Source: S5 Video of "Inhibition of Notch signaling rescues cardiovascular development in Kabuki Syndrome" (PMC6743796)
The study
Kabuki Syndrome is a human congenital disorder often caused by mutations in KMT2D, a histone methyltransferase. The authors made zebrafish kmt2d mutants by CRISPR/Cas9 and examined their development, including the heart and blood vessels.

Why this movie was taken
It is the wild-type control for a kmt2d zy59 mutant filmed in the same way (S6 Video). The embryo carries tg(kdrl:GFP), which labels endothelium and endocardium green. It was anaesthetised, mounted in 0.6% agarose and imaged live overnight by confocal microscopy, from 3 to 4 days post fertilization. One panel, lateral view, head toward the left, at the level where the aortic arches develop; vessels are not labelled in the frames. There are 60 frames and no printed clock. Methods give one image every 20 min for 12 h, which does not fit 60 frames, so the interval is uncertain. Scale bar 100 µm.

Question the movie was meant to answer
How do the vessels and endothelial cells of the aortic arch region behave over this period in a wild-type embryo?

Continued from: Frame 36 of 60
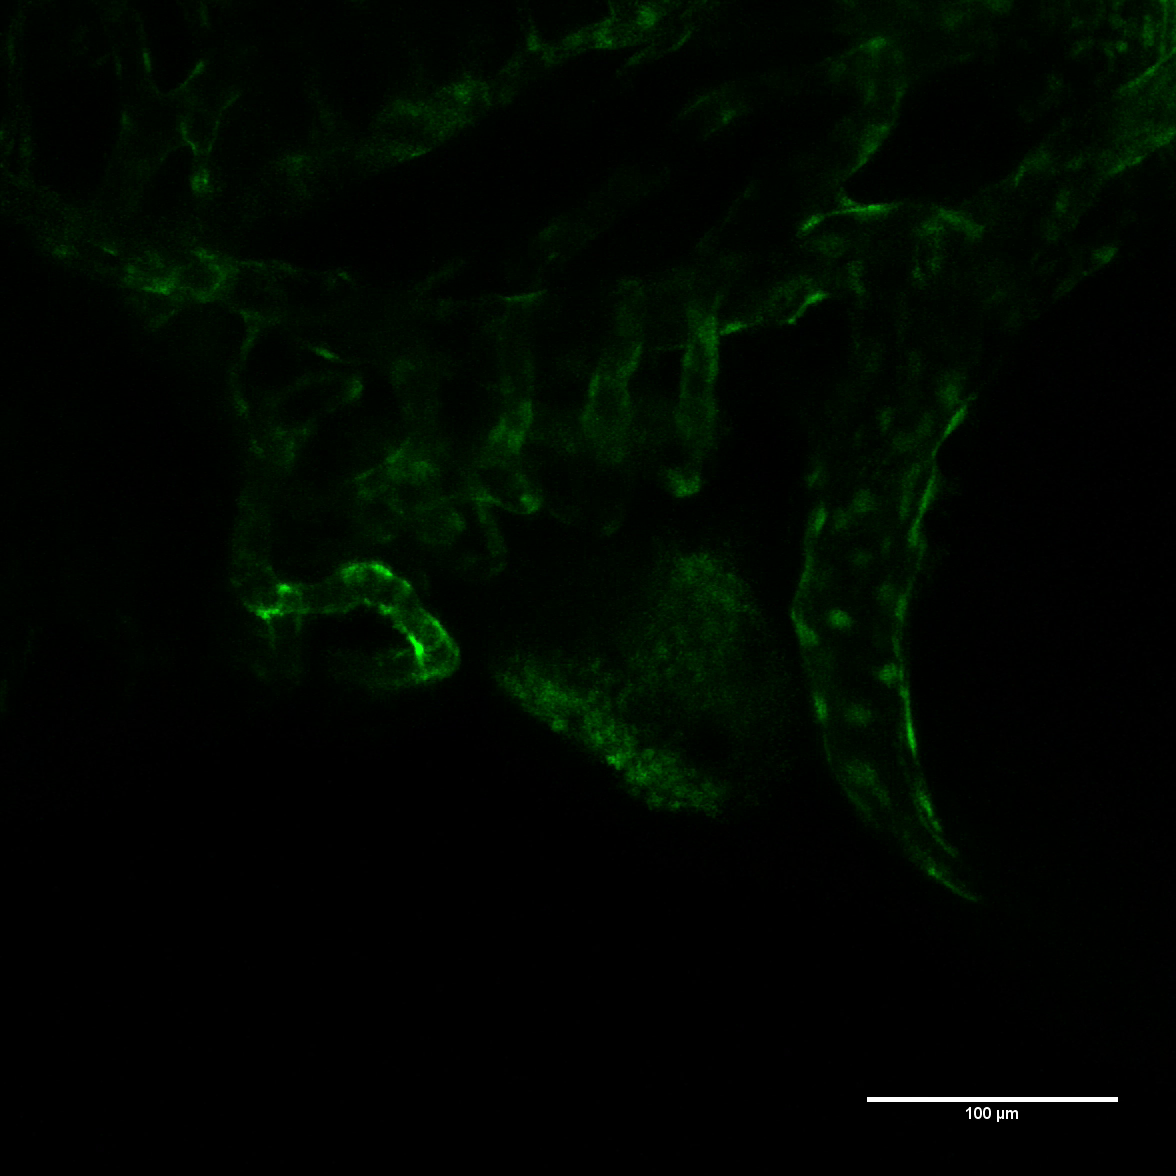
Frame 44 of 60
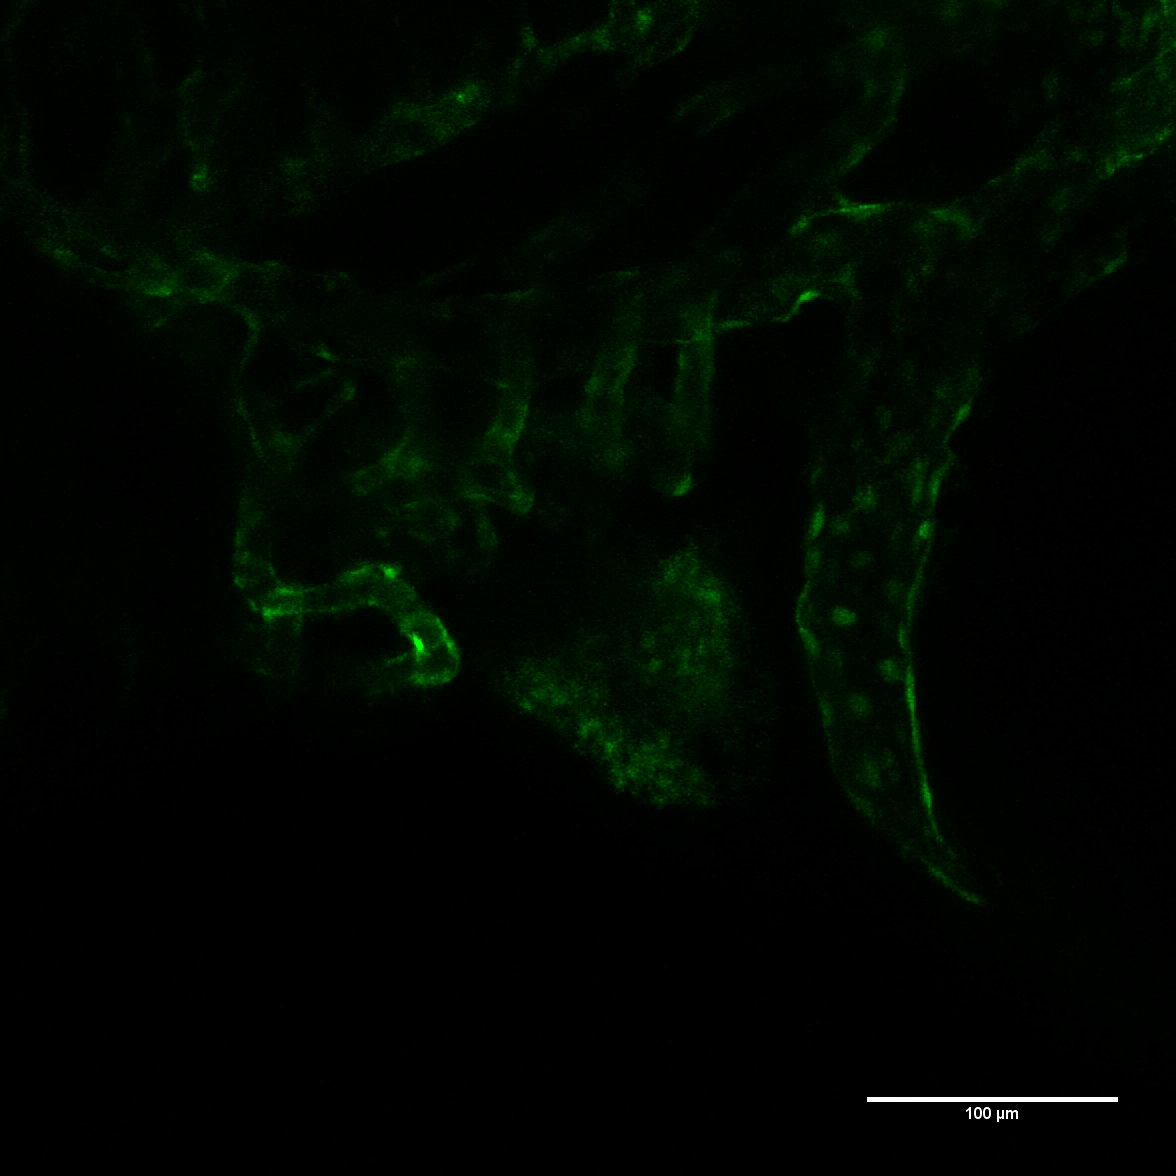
The common cardinal vein has nearly stopped broadening. At mid-length it widens only from about 41 to 44 µm and its lower third stays close to 39 µm, while the endothelial cell bodies on its face keep their order with only micrometre-scale shifts, so the wall shows no obvious rearrangement. The doubled lower rear wall resolves gradually into one continuous line. A curved or folded wall changing its angle to the viewer explains this more simply than loss of an endothelial layer, and weakens my suggestion of overlapping cells.

The most posterior arch holds its tip position, ending in a compact endothelial cap with no new sprout or visible connection. The mandibular vessel shows clearer parallel walls and a more distinct ascending limb, while head vessels above it fade; slow tissue drift probably continues.

The heart changes more. Its rear border moves headward by roughly 12 µm while its front end stays put, leaving a wider dark space between heart and vein. The ventral endocardial band becomes dimmer and more diffuse, while the dorsal-rear patch brightens and gains a sharper rear edge. The heart is probably shifting or reorienting while still beating; these frames cannot show a change in contraction.

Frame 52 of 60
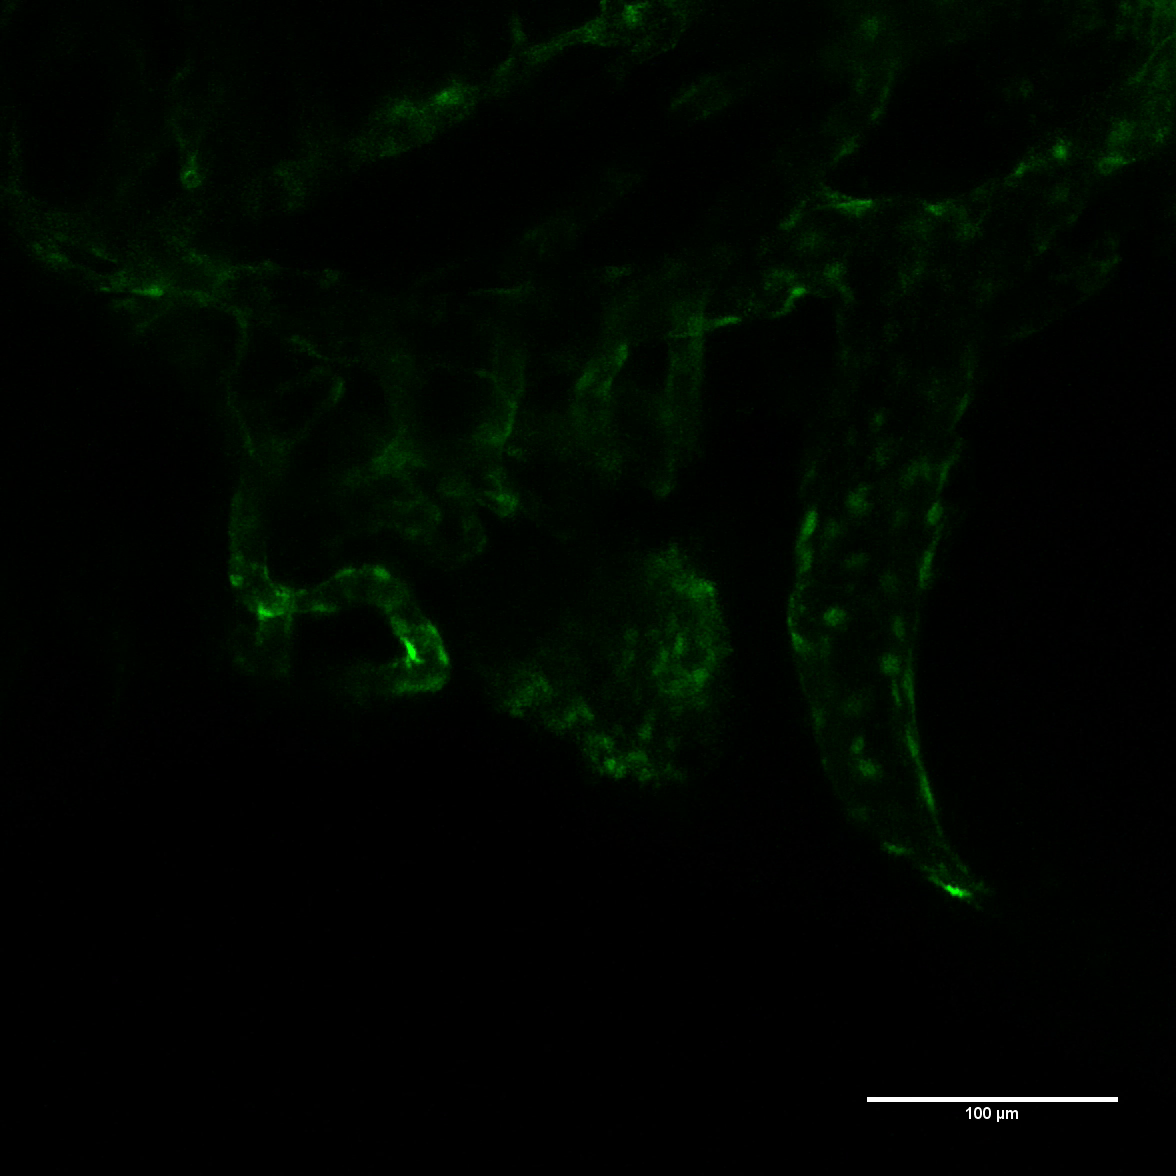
The arch region keeps its established vascular pattern and is mostly being carried slowly headward. The mandibular vessel, arch arteries and dorsal head vessels all move forward together by roughly 3-5 µm, and the most posterior arch tip by about 7 µm, which points to shared movement of the embryo in its mount rather than migration of individual endothelial cells. The most posterior arch shows no sprout; its endothelial cap dims steadily, probably as it leaves focus, so this is not evidence of regression.

The common cardinal vein resumes a modest broadening, from about 44 to 49 µm at mid-length. Its front wall shifts forward about 3 µm with the rest of the tissue while its rear wall moves back by a similar amount, and its endothelial cell bodies keep their order. The rear wall, which had become one continuous line, separates again into short overlapping streaks, supporting a changing view of a curved wall. Endothelium at the ventral tip brightens from mid-interval, through either local bunching or better focus.

The endocardium becomes clumpier, with a curved rear rim, and its lower rear border draws headward by roughly 10 µm. The heart is probably still shifting or reorienting; these frames cannot reveal a change in beating.

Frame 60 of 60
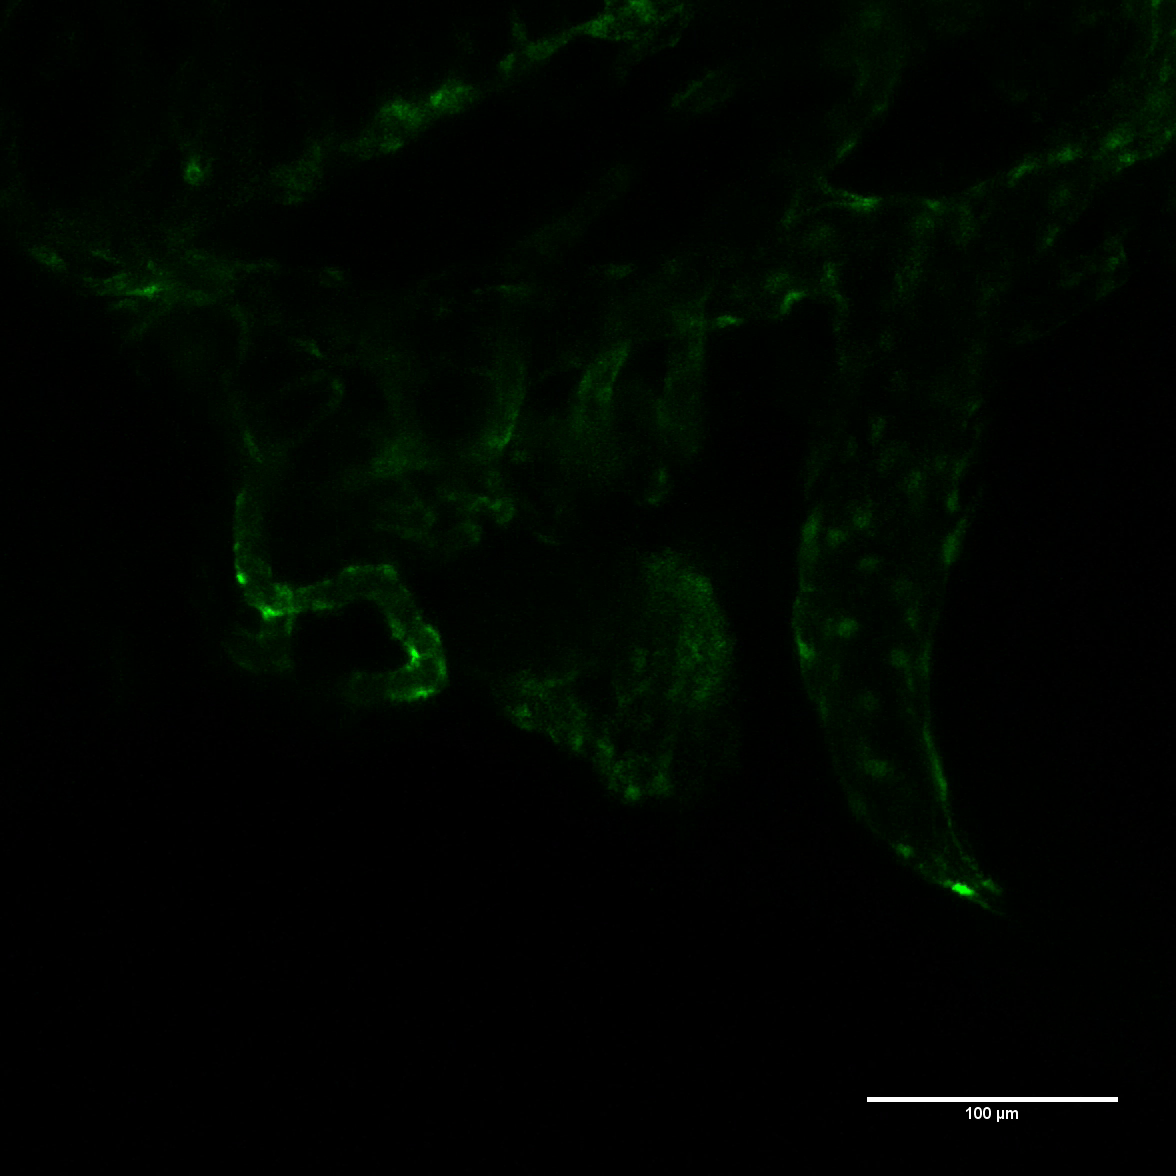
The common cardinal vein broadens further as its rear wall moves tailward by about 4-8 µm along its length while its mid-length front wall almost stands still. It reaches roughly 53 µm at mid-length. Endothelial cell bodies in the lower half and middle of the vein shift tailward by about 2-6 µm, those higher up barely move, and all keep their order. The mandibular vessel hardly moves, so shared drift of the embryo does not explain the widening; the wall is probably distending or turning to present a broader face. The rear wall's streaks merge into one line again, consistent with a changing view of a curved wall.

The most posterior arch dims ventrally as its tip shifts a few micrometres forward, without sprouting or visibly joining another vessel. The arch ahead keeps paired walls around a dark lumen.

The endocardium switches between clumped and smooth profiles from one frame to the next, which is best explained by scans catching different beat phases. Its dorsal rear border, in contrast, now holds its position, so the earlier headward shift of the heart has slowed or stopped. Overall, this wild-type embryo keeps an established arch pattern, with modest local remodelling and a much broader venous profile, though dimming limits finer conclusions.

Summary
The aortic arch arteries carry blood from the heart to the dorsal aortae, and the common cardinal vein returns it. At frame 1 (about 3 days), kdrl:GFP shows endothelium already forming tubes with lumens, with blurred endocardium consistent with a beating heart. The wide longitudinal vessel over the arches joins the common cardinal vein and is probably the primary head sinus. By frame 12, the endothelium below the most posterior visible arch surrounds a clear opening. By frame 28 this is a bulb, by frame 44 a small cap, and by frame 60 it is faint. Arch ventral ends shift headward throughout, and the mandibular-region vessel follows much less.

At mid-length the vein narrows from roughly 27 to 17 µm by about frame 14, then broadens to about 36 µm by frame 28, 44 µm by frame 44 and just over 50 µm by frame 60. The heart's rear border meanwhile moves headward by some 35 µm, away from the vein. Signal falls by about half in arches, mandibular vessel and vein alike. The mutant movie does not dim in this way, so bleaching is not the only candidate; loss of depth or focus may contribute. The interval is uncertain: 20 min per frame would give about 20 h, whereas a 12 h recording would mean about 12 min.

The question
The movie answers it partly. In this wild-type embryo, the arch arteries are present at the start, and the main pattern persists while their ventral ends change shape and move forward (frames 1, 12, 28, 44). I saw no sustained sprout, confirmed new connection or definite vessel loss. The early sprout beside the posterior arch faded by about frame 18. Individual endothelial cells can be followed only on the vein, where they keep their order; one cell body there looks doubled in isolated frames (44, 52, 53) and single again afterwards, so it is not evidence of division. Arch cells cannot be resolved well enough to show migration or division. Dimming limits frames 44-60. Flow is not visible, and one control embryo cannot define normal variation or the mutant difference.

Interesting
1. The common cardinal vein narrows, then roughly triples in width. In the companion wild-type embryo filmed from 2 to 3 days, the same vein only narrows, from about 38 to 22 µm. Prolonged tricaine slows heart rate and blood flow and causes pericardial oedema in other work (PMC4526548), so distension from slowed circulation under long anaesthesia is possible, and the widening space between heart and vein would fit. The broader profile is clear; true dilation is moderately likely, because a turning vein could mimic it. Full z-stacks, heart-rate measurements and unmounted siblings would test this.

2. The most posterior arch pivots: its ventral tip moves headward about 34 µm, its dorsal part only about 18 µm. Growth of the jaw and pharyngeal skeleton may carry the arteries. I am fairly sure of the unequal displacement, less of its cause. Imaging cartilage or neural crest alongside endothelium would test it.

3. The ring beneath this arch becomes a compact cap. It could be a vascular loop closing or remodelling before gill vessels form; in older larvae, branches of the posterior arches lie where the gills develop (PMC9239679). My confidence is low because the depth of view changes too. Three-dimensional imaging with an endothelial nuclear marker and flowing labelled blood cells would distinguish closure, bending and drift.

